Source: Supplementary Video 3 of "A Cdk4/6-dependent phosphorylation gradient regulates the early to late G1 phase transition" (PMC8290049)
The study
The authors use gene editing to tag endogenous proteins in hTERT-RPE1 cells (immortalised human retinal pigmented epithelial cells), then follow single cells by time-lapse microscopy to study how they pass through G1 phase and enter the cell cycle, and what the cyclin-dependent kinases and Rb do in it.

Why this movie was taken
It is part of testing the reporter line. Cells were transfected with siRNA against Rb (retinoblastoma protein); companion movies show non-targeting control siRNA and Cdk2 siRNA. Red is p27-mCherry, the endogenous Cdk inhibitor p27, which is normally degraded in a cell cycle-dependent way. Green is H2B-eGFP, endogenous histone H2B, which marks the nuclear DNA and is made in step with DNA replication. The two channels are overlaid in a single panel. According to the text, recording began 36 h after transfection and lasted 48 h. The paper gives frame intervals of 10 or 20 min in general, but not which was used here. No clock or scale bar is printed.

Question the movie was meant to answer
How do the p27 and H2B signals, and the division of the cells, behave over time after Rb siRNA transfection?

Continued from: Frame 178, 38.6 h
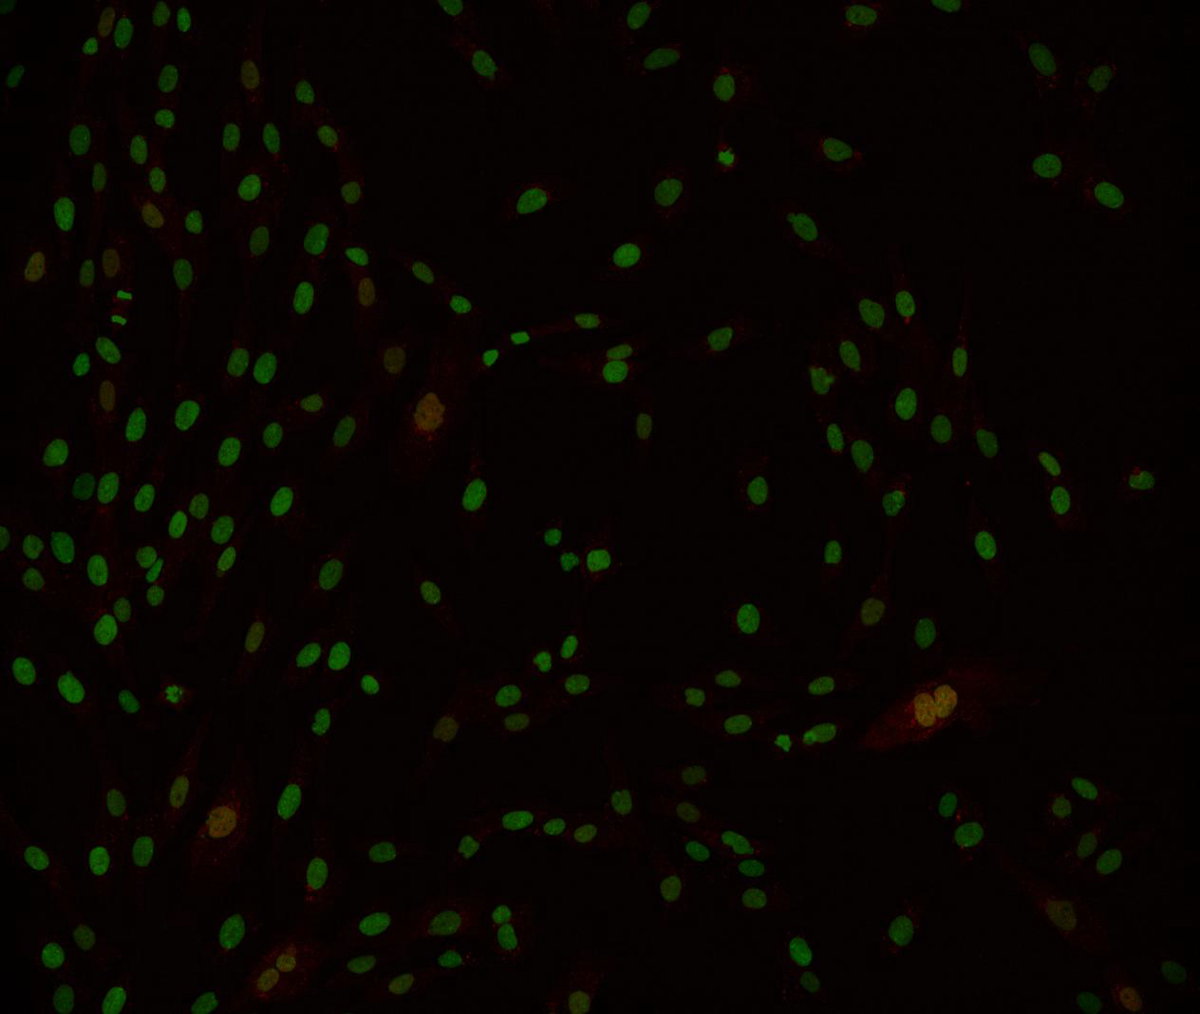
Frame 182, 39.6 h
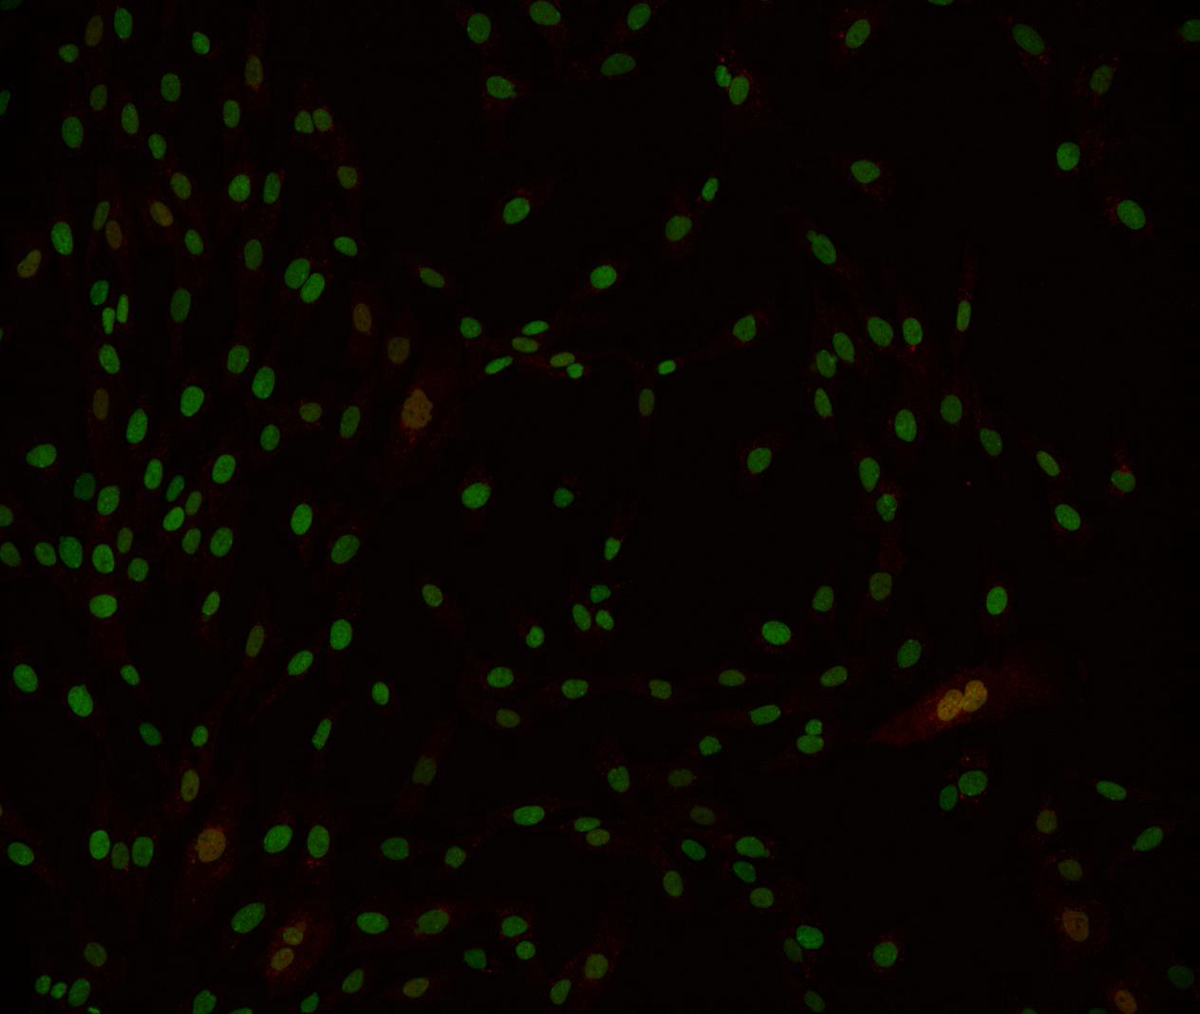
Divisions continue, with chromatin going from decondensed to segregated within about 45 minutes. A central H2B-bright, p27-poor cell has an interphase nucleus at 38.6 h, a condensed, ragged figure at 38.8 h, a compact plate at 39.1 h and separated chromatin at 39.3 h. By 39.6 h its small daughter nuclei are far apart, one connected by a narrow process to the cell beyond, as expected of daughters reattaching and migrating. Just below, a cell beside the daughters born at 38.1 h also divides, separating by 39.1 h. The upper-centre plate and the lower-left scattered figure both resolve by 38.8 h, consistent with prompt chromosome alignment and APC/C activation.

The large lower-right cell is clearly p27-positive and undivided. So are the binucleate cell, whose p27-to-H2B ratio has risen slowly from about 1.0 at 27.0 h to 1.4 with no gain in H2B, and the two probable tetraploid daughters, now near 1.4 to 1.5. p27 is thus being accumulated, not merely retained, in non-dividing cells despite Rb siRNA, though whether it causes the delay is untested here.

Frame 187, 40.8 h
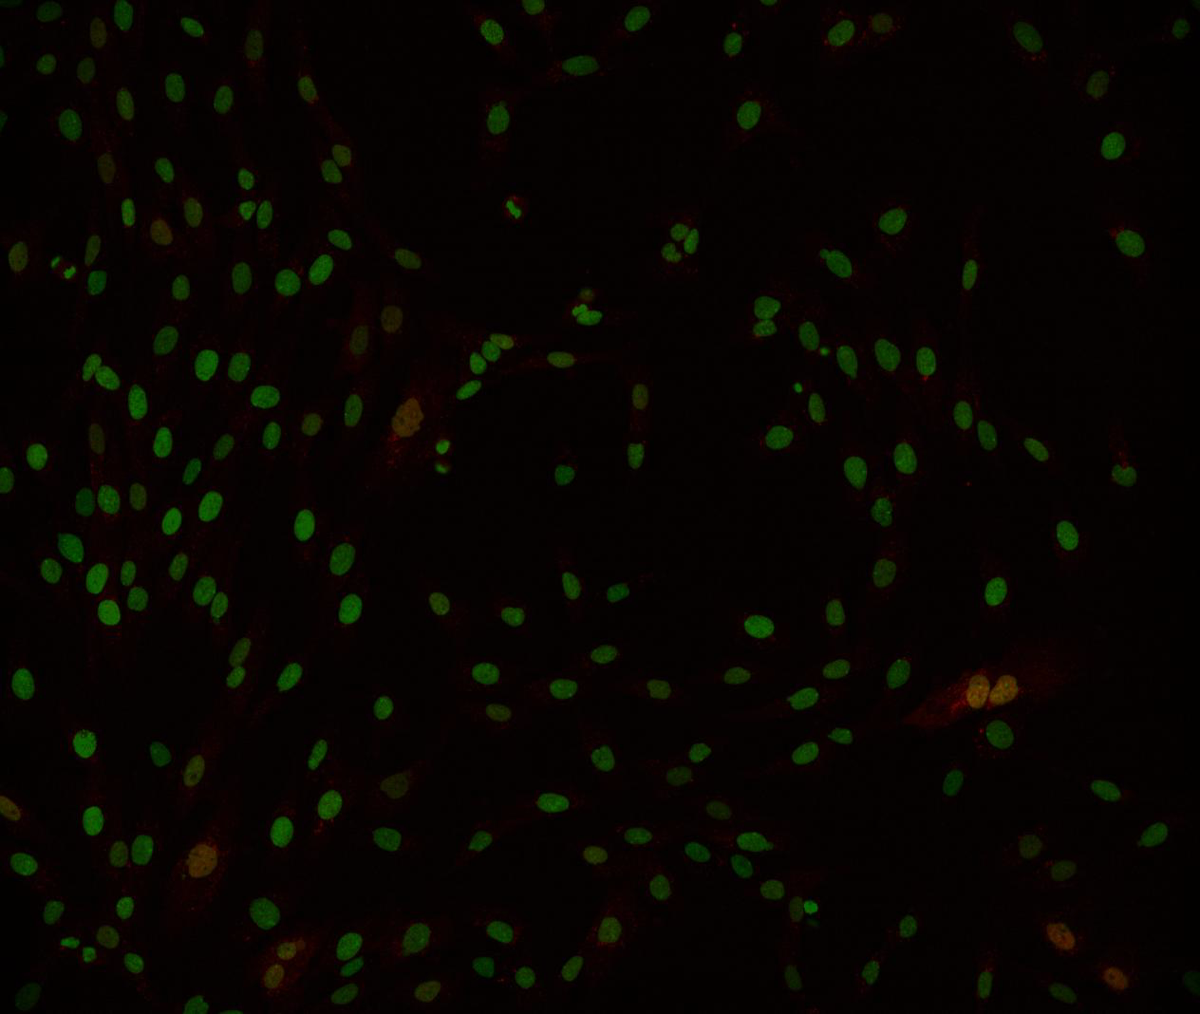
Several p27-poor, H2B-bright cells now divide in scattered places, showing that cells are still reaching the end of G2. One of them, left of centre, moves up beside a large p27-positive cell and still has an interphase nucleus at 40.1 h. Its chromatin narrows by 40.3 h, forms a plate by 40.6 h and is separated by 40.8 h. The large neighbour stays in interphase with p27 and a lobed nucleus, so contact with a dividing cell does not trigger its own division; each cell seems to follow its own Cdk activity.

At upper centre, a plate at 40.1 h splits by 40.3 h, and compact daughter nuclei have formed by 40.8 h. A second cell nearby follows about 15 minutes later, and new mitotic figures appear at upper left and upper centre.

The binucleate cell keeps high p27 and both nuclei, and two lower-right cells also remain clearly p27-positive. Rb siRNA therefore still coexists with p27-high, undivided cells. Two tiny bright bodies right of centre could be fragments or compact daughters; their origin is unclear.

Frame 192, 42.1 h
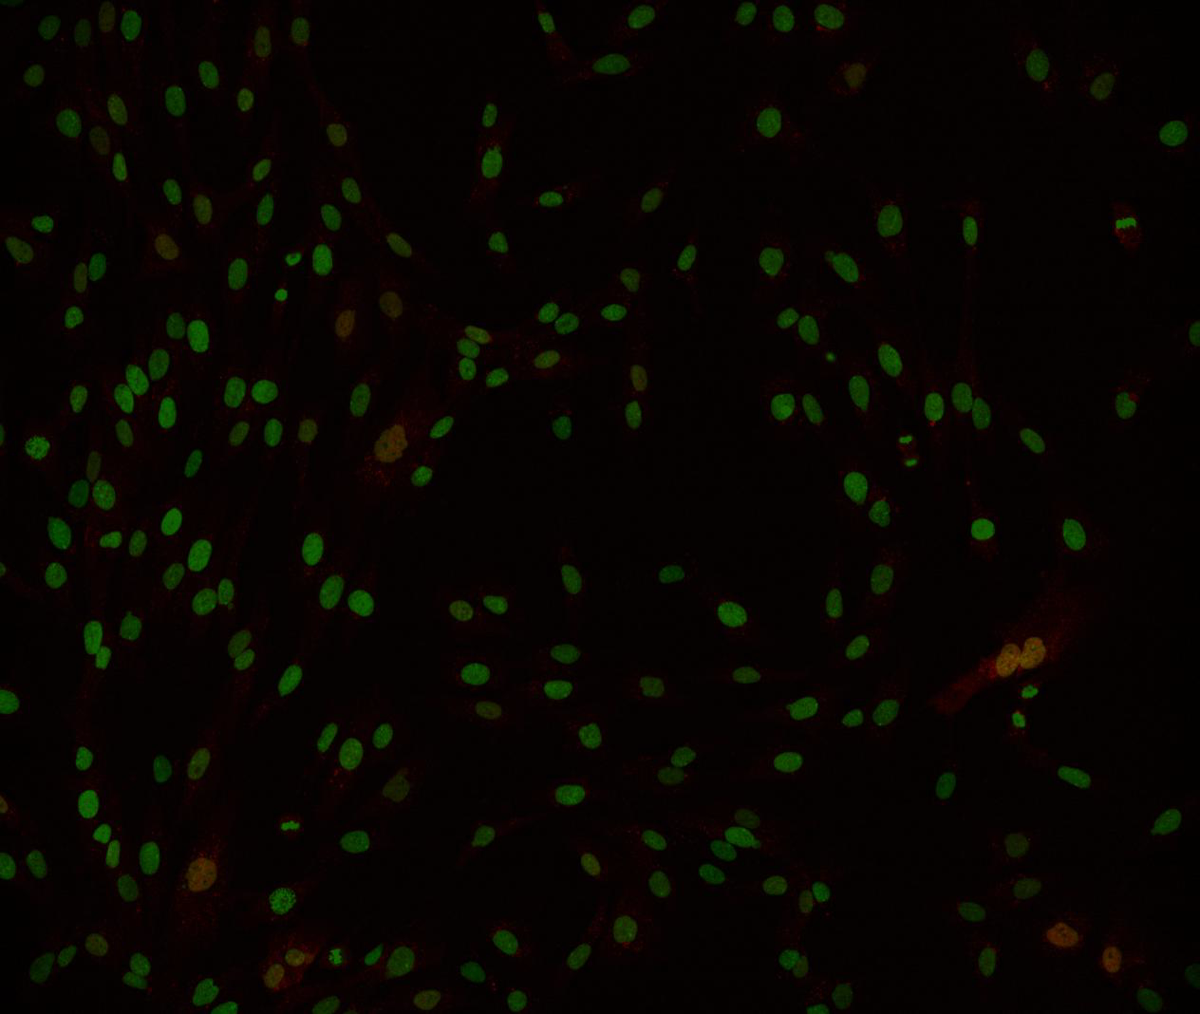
Mitosis continues at scattered sites, and chromosome capture and segregation are strikingly quick. In the left-hand group, two H2B-bright, p27-poor cells have intact nuclei at 40.8 h, plates at 41.1 h and separated chromatin by 41.3 h; their daughters re-form nuclei by about 42.1 h. One or both may already have been in prophase at 40.8 h.

A cell beside the p27-high binucleate cell is still in interphase at 41.6 h, yet has divided its chromatin by 42.1 h. The binucleate cell keeps both nuclei and its p27, so its delay again looks cell-intrinsic rather than a local limit on growth. New plates, an anaphase right of centre and coarsely textured, probably prophase nuclei show that G2 cells are still feeding into mitosis.

The daughters beside the large p27-positive cell have expanded and moved apart. Of the two tiny bodies right of centre, one stays compact and the other now overlaps a neighbour's nucleus, favouring fragments over daughters.

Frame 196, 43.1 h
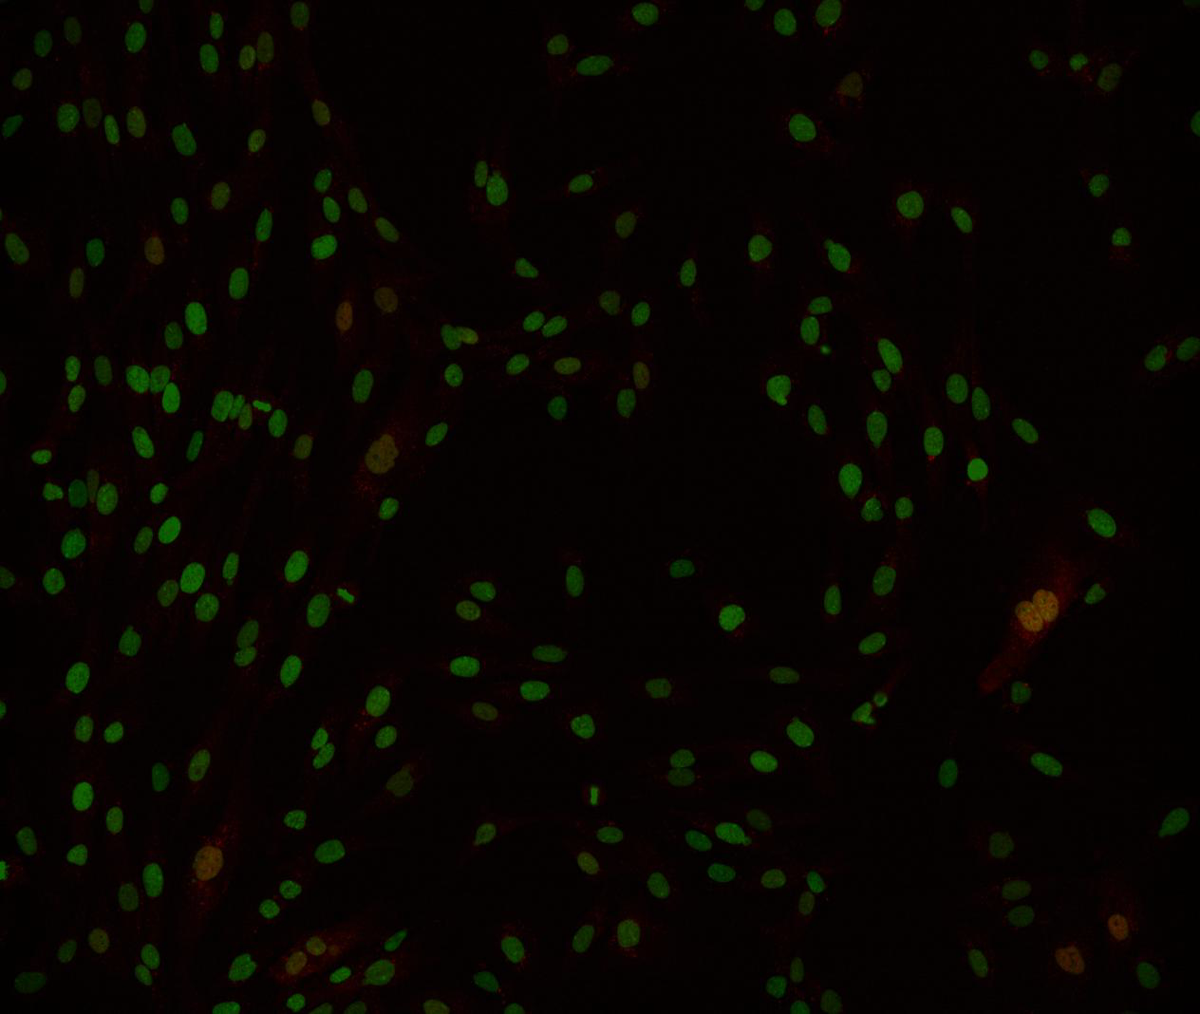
Cells leaving G2 are still passing rapidly through mitosis in several places. In the left-hand group, one coarsely textured nucleus at 42.1 h was indeed in prophase: it has a plate by 42.3 h and separated chromatin by 42.6 h, with small daughter nuclei re-forming at 43.1 h. Two H2B-bright, p27-poor cells nearby still have interphase nuclei at 42.6 h, become ragged and condensed at 42.8 h, and hold plates at 43.1 h. This is consistent with abrupt Cdk1-cyclin B activation followed by quick chromosome alignment. At upper right, the plate seen at 42.1 h splits by 42.3 h, and a cell above it divides by 42.8 h.

The daughters born beside the p27-high binucleate cell end up on opposite sides of it, probably as they reattach and migrate. That cell keeps both nuclei and its p27, as does a p27-positive pair at lower left that seems to share one cytoplasm. The two large probable tetraploid daughters now diverge: the lower one holds its p27, while the upper one, which had peaked near 41 h, begins to lose p27 as its nucleus enlarges, perhaps the start of S phase. Rb siRNA has not forced every cell through G1, and even sisters differ in how long they stay there.

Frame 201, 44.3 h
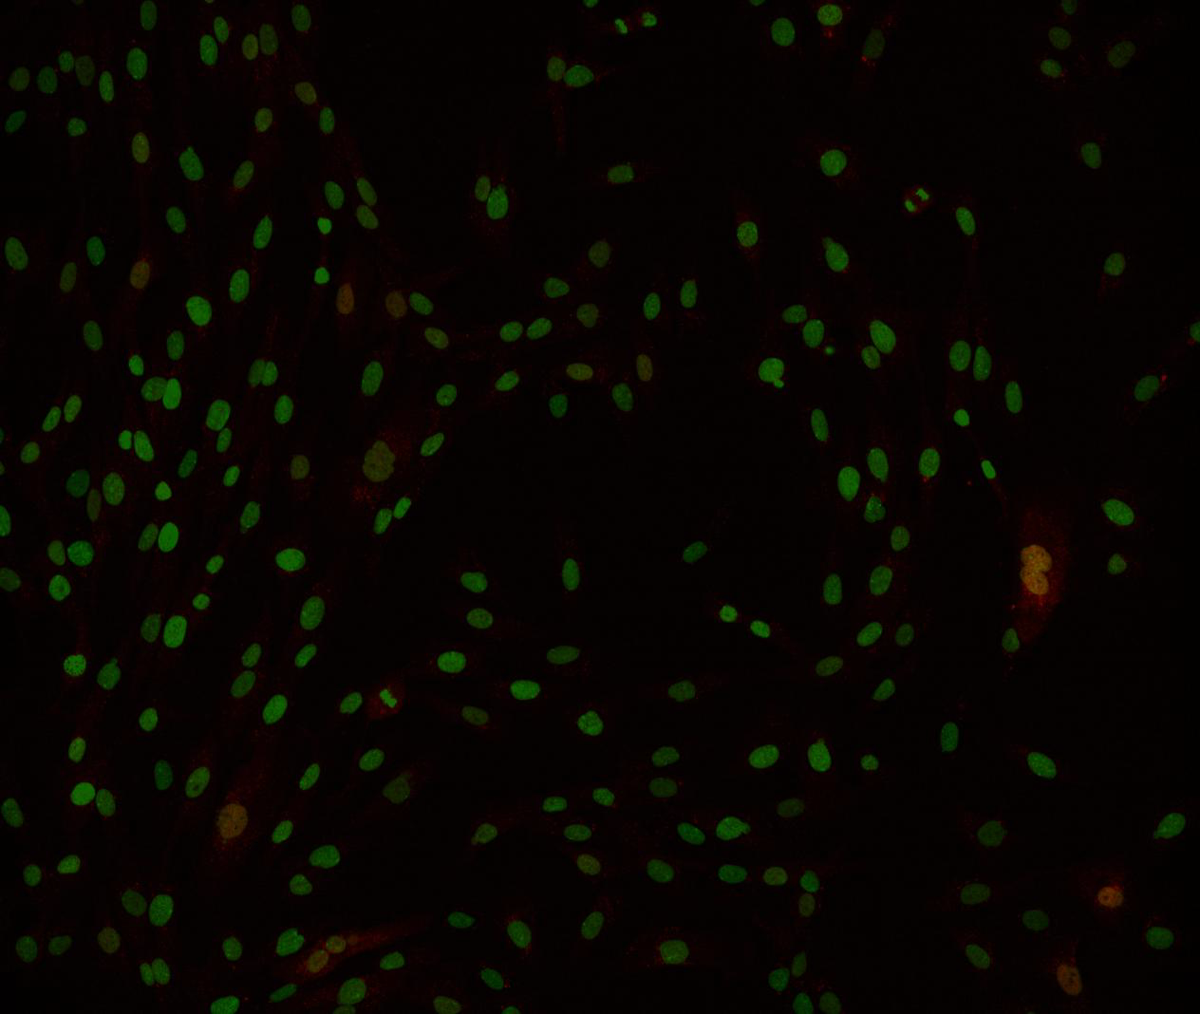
Cells keep leaving G2 at widely separated sites, and some show chromosome arrangement more clearly. At upper right, an H2B-bright, p27-poor cell still has an interphase nucleus at 43.8 h, holds its chromatin in a ring at 44.0 h and is in anaphase by 44.3 h. An upper-centre cell also passes from a ring to separated chromatin. A ring fits chromosomes arranged around the spindle in prometaphase, or a metaphase plate seen end-on.

In the left-hand group, both plates from 43.1 h separate by 43.3 h. A neighbour is coarsely condensed at 43.5 h, has a plate at 43.8 h and separates by 44.0 h. Another, still in interphase at 44.0 h, has condensed by 44.3 h; the p27-channel signal around its chromatin is probably cytoplasm concentrated by rounding, or autofluorescence, rather than new p27.

The upper of the two probable tetraploid daughters is now losing p27 fast: its p27-to-H2B ratio falls from about 1.2 to 0.8 as its summed H2B starts to climb, which fits S-phase entry after some ten hours in G1. Its sister, the p27-high binucleate cell, the lower-left pair and two lower-right cells keep p27 and stay undivided. The tiny body right of centre stays compact, further favouring a fragment.

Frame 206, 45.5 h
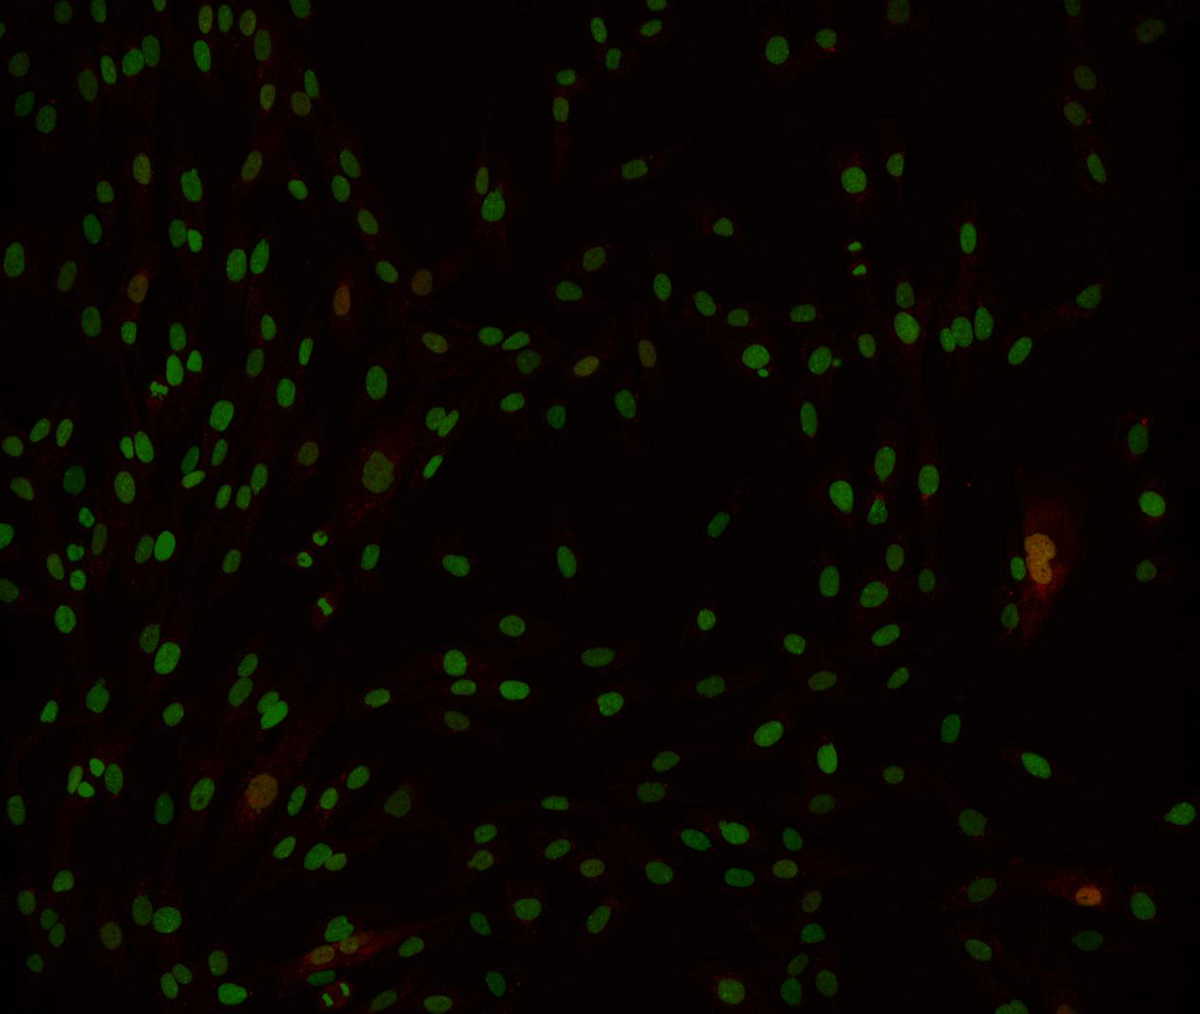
Cells are still leaving G2 throughout the field, and the left-hand group shows a full M phase in under an hour. One H2B-bright, p27-poor cell there has an interphase nucleus at 44.8 h, a plate at 45.0 h, separated chromatin at 45.3 h and re-forming daughter nuclei at 45.5 h. Its neighbour follows, in interphase at 45.3 h and condensed at 45.5 h. Nearer the left edge, another cell is ragged at 44.8 h and separating by 45.0 h. The cell condensed at 44.3 h reaches anaphase by 44.5 h, and its p27-channel halo does not become strong nuclear p27 in the daughters, supporting concentrated cytoplasm or autofluorescence.

The upper probable tetraploid daughter continues to lose nuclear p27 while its H2B builds up, as expected of a cell moving through S phase. Its sister, the p27-high binucleate cell and the lower-left pair stay p27-positive and undivided, even as cells beside the pair divide; one p27-positive lower-right cell is leaving the field.

The second tiny body right of centre, which overlapped a nucleus, now lies just outside it. It is probably a micronucleus or fragment, and its origin remains unclear.

